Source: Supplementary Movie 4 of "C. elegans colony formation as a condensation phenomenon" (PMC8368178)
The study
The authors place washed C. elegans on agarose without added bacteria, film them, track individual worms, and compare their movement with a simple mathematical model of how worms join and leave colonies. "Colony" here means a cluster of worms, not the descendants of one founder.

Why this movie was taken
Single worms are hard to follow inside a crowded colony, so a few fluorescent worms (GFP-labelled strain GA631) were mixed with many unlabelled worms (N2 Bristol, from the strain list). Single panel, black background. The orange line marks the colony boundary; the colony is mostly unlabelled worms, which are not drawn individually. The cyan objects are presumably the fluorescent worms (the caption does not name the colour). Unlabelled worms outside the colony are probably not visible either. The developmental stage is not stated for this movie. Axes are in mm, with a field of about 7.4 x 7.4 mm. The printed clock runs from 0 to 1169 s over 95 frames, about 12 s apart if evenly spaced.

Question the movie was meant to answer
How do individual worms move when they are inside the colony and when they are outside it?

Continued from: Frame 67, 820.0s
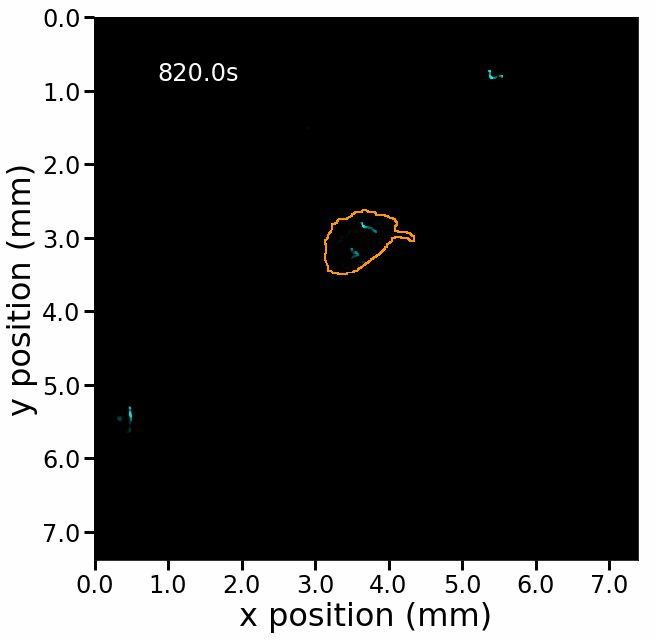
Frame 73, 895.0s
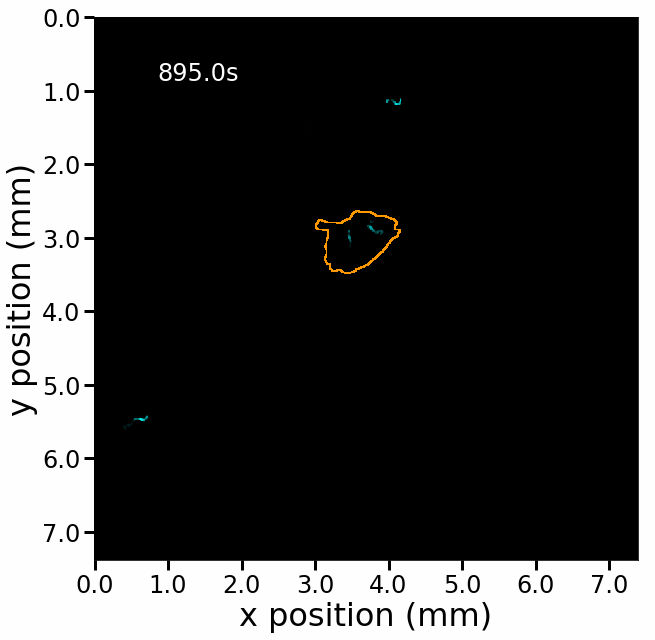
The worm that left stops, folds and sets off on a new heading, a likely omega-like turn that redirects its roaming. It makes almost no progress from 820 to 845 s, bending into a compact coil at 833 s and then straightening. It next runs at 0.03–0.04 mm/s until 883 s, first passing mainly alongside the colony and then curving toward it, before slowing to about 0.016 mm/s. By 895 s it is still about 1.5 mm from the upper edge, so a return is possible, but a curving search path explains this as well as attraction.

The far outsider also reorients: it tightens into a hook by 883 s, then stretches along a new line, its bright end leading by 0.15–0.2 mm. Whether this starts a run is unclear.

Inside, the lower member uncurls and creeps inward about 0.2 mm over 75 s, while the upper one holds until 858 s and then rebends, shifting about 0.1 mm. Both move, but roughly tenfold slower than the runner. A GFP-free projection opposite the flickering arm may be an unlabelled worm.

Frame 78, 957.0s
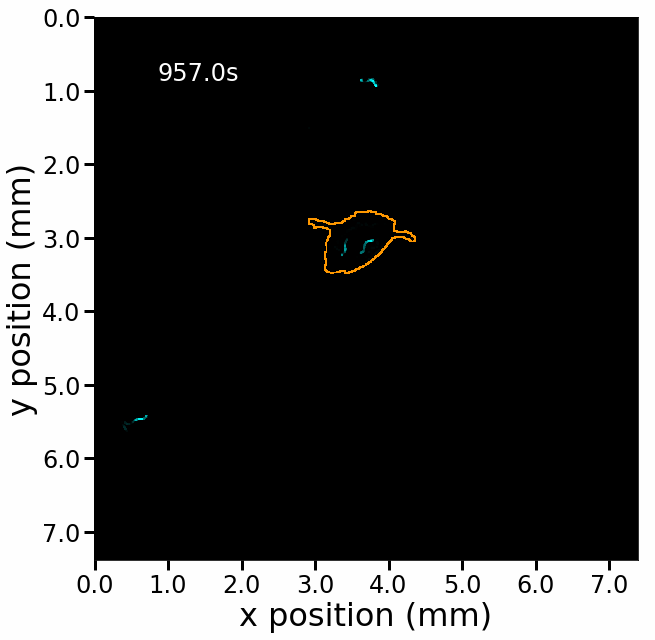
The labelled worm that left the colony breaks off its approach and reorients away, so its curve toward the crowd did not become a return. It covers about 0.25 mm by 908 s (0.02 mm/s), backs up by roughly 0.15 mm, then folds into a tight bend through 932–945 s. By 957 s it has stretched along a new course and lies about 1.75 mm from the upper edge, 0.25 mm farther than before. This probably combines a reversal with a deep turn, as in food search.

A crowded worm can turn sharply too: the member nearer the arm hooks at 920 s, swings its body axis by nearly a right angle, then creeps about 0.2 mm inward at 0.005–0.01 mm/s. The other labelled member stays put until 945 s, then slides about 0.15 mm toward the lower flank. Crowding therefore does not prevent reorientation, though no run follows.

The far outsider draws back into a hook, then re-extends along its earlier line, so its reorientation did not start a run. The projection opposite the arm now persists with its tip in one place, shortening only briefly at 945 s. That steadiness favours an unlabelled worm anchored in the crowd over worms joining or leaving.

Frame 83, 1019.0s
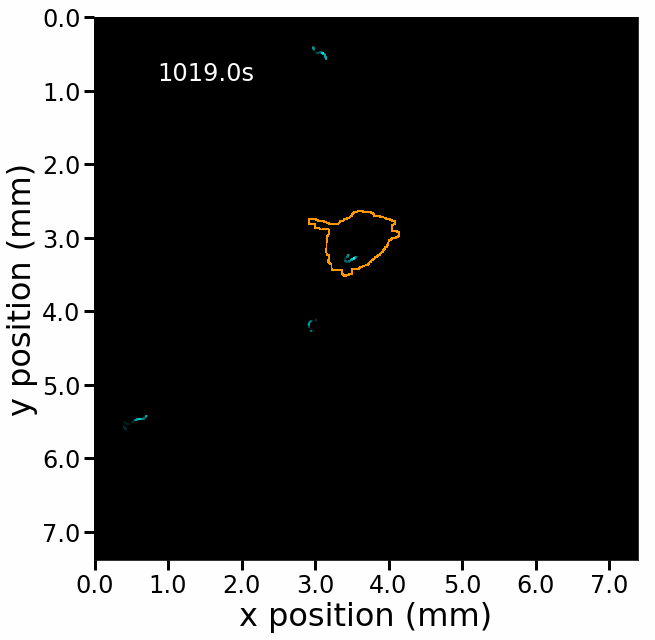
A further labelled departure shows a crowded worm switching from creeping to running, then turning back soon after leaving. The dimmer member creeps toward the lower flank and touches its labelled neighbour by 982 s, as the nearby boundary bulges slightly. By 995 s it is gone from the colony and a labelled worm lies about 0.4 mm outside that flank. The crossing itself falls between frames, but position and timing make an exit far likelier than a passer-by. Its speed rises from about 0.01 to 0.05 mm/s and holds until 1007 s, so crowding did not prevent a run. By 1019 s it has come back roughly 0.4 mm and is curled into a C, probably after a reversal or sharp turn. Contact might have triggered the exit, but one case cannot separate that from spontaneous switching.

Its neighbour slides about 0.2 mm inside, then hooks without leaving. The earlier leaver keeps moving away, slowing from about 0.02 to below 0.01 mm/s, while the far outsider rests.

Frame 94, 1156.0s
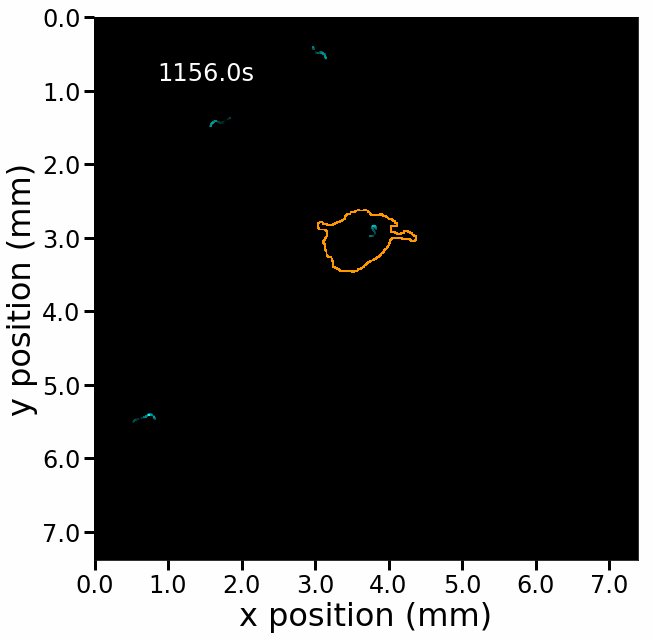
The worm that left the lower flank probably turns from local search into a long, fast run, while others rest outside and one explores inside, so neither crowding nor isolation alone sets how a worm moves. It moves about 0.6 mm by 1044 s, then sightings in nearly every frame trace one sweep at 0.07–0.11 mm/s: away from the colony, past the far outsider, briefly out of view near the edge of the field, and by 1156 s round to the other side. It stays roughly 1.5 mm or more from the colony after 1057 s and never turns into it. A second, blurred GFP-labelled worm near the lower edge of the field between 1032 and 1082 s leaves identity uncertain, especially at 1082 s.

The one labelled member still seen inside no longer just lingers: it creeps inward, rebends and waits until 1069 s, then crosses the colony's middle, swings toward the lower flank and returns by 1156 s. Its steps of about 0.1–0.25 mm per frame (0.01–0.02 mm/s) never cross the boundary. Crowding thus permits exploration, though neighbours may shorten each run.

The earlier leaver holds one posture for 137 s, so roaming has lapsed into a long pause without crowding. The runner probably passes within about 0.2 mm of the far outsider at 1106 s, as that worm slides about 0.1 mm; touch could have roused it, although it has stirred alone before.

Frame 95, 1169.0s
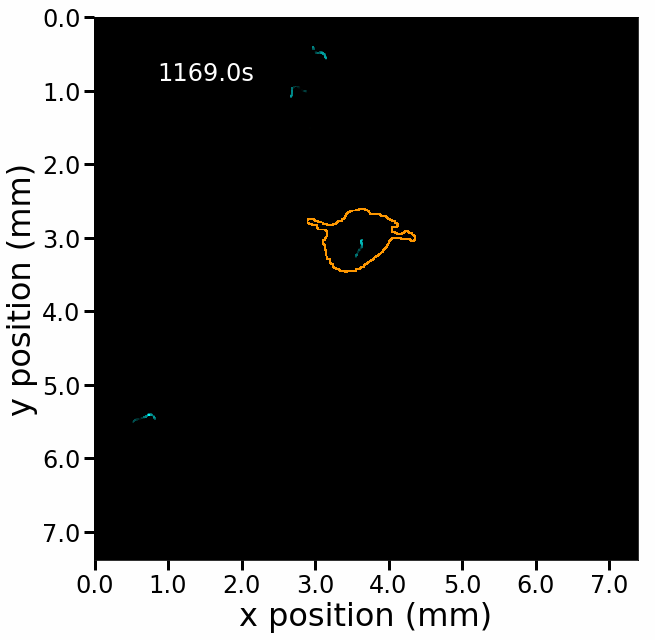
The last labelled member seen inside the colony turns a coil into a run, while a roamer outside goes about four times faster. The inside worm straightens from a tight S and slides roughly 0.28 mm toward the colony's middle (0.02 mm/s), without reaching the boundary. The roamer, if it is one animal, covers about 1.1 mm (0.09 mm/s), dim end leading. It passes alongside the colony about 1.7 mm from the edge and ends sharply bent about 0.6 mm from the resting earlier leaver, perhaps starting a turn.

That leaver has now held its posture for about 150 s and the far outsider rests too, so slowness does not require crowding. The GFP-free projection, shortened at 1156 s, is outlined at its earlier full length again, as expected of one resting unlabelled worm that is detected intermittently.

Overall, labelled worms switch between lingering, turning and running in both settings; the fastest runs occur outside, probably because neighbours obstruct movement. Exits and one return fit such switching plus chance encounter; attraction is neither shown nor excluded.

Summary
*C. elegans* crawl by passing alternating dorsal–ventral bends along the body. Travel depends on how long each run lasts before a pause, reversal or sharp turn. Here a colony about 1.4 mm across, arm included, stays in place for 1169 s while individual members move and some leave. At first about four GFP-labelled members mostly rebend and exchange contacts, shifting about 0.1–0.2 mm. One probably leaves in a fast run between 162 and 174 s. Another leaves at 485–510 s, runs, turns, and rejoins by 634–646 s. Two more leave between 696 and 709 s and between 982 and 995 s, their crossings falling between frames. The last visible member crosses the middle of the colony after 1069 s. Outside, one worm shuttles locally until about 560 s, then turns, runs and probably leaves the field by 671 s. Another lingers far away almost throughout, while roamers run at 0.05–0.17 mm/s; one, probably the last leaver, sweeps around the colony at 0.07–0.11 mm/s after 1044 s. Switching between lingering, turning and running probably drives exits, while returns need only chance encounter.

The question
The movie answers this partly. Inside, labelled worms usually bend or creep at about 0.01 mm/s or less, with steps up to 0.02 mm/s, and can turn sharply (920–957 s). Exits require faster movement, 0.035–0.07 mm/s, and more at 162–174 s. Outside, worms rest, shuttle or turn, but also run at 0.03–0.11 mm/s (497–522, 646–659 and 1044–1169 s) and up to about 0.17 mm/s (410–435 s). The range is therefore wider outside, with clearly faster runs, although slowness also occurs there. In other work, dauers moved to a fresh plate likewise split into quiescent and fast, straight-moving animals (PMC9749223), but the stage here is not stated. The 485–510 s exit and 622–646 s return show the transitions best. Few labelled worms, 12 s gaps, uncertain identities and hidden neighbours prevent estimates of joining or leaving rates, and attraction remains untested.

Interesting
First, the colony keeps its place and approximate size (its main body stays near 0.6–0.7 mm²) while visible labelled members fall from about four to one. Unlabelled arrivals could balance departures, or a few labelled losses may be too small to show. GFP-free projections that return in the same place are probably resting unlabelled worms, outlined intermittently, as whole dauers hang from the colony in another movie of this study; they are not evidence of traffic. Confidence in turnover is moderate. Label N2 and GA631 with different fluorophores, swap the labels and count crossings.

Second, the far outsider ends within about 0.2 mm of where it began, despite repeated bending and shuttling. It may be in a persistent low-roaming state, or be injured or held by unseen neighbours. Confidence in lingering is high, but identity is uncertain near 385 s and the cause is unknown. Brightfield tracking, with gentle touch afterward, would help.

Third, the leavers of 485, 709 and 995 s all ran, then turned sharply within about 1.5 mm of the edge; one rejoined and another came partly back before probably dispersing. Losing contact or a chemical or oxygen cue might trigger turning. Confidence is low, since ordinary search also fits. Compare turn rates by distance from real colonies and sham boundaries, using *daf-22* (pheromone-deficient) colonies and controlled oxygen.

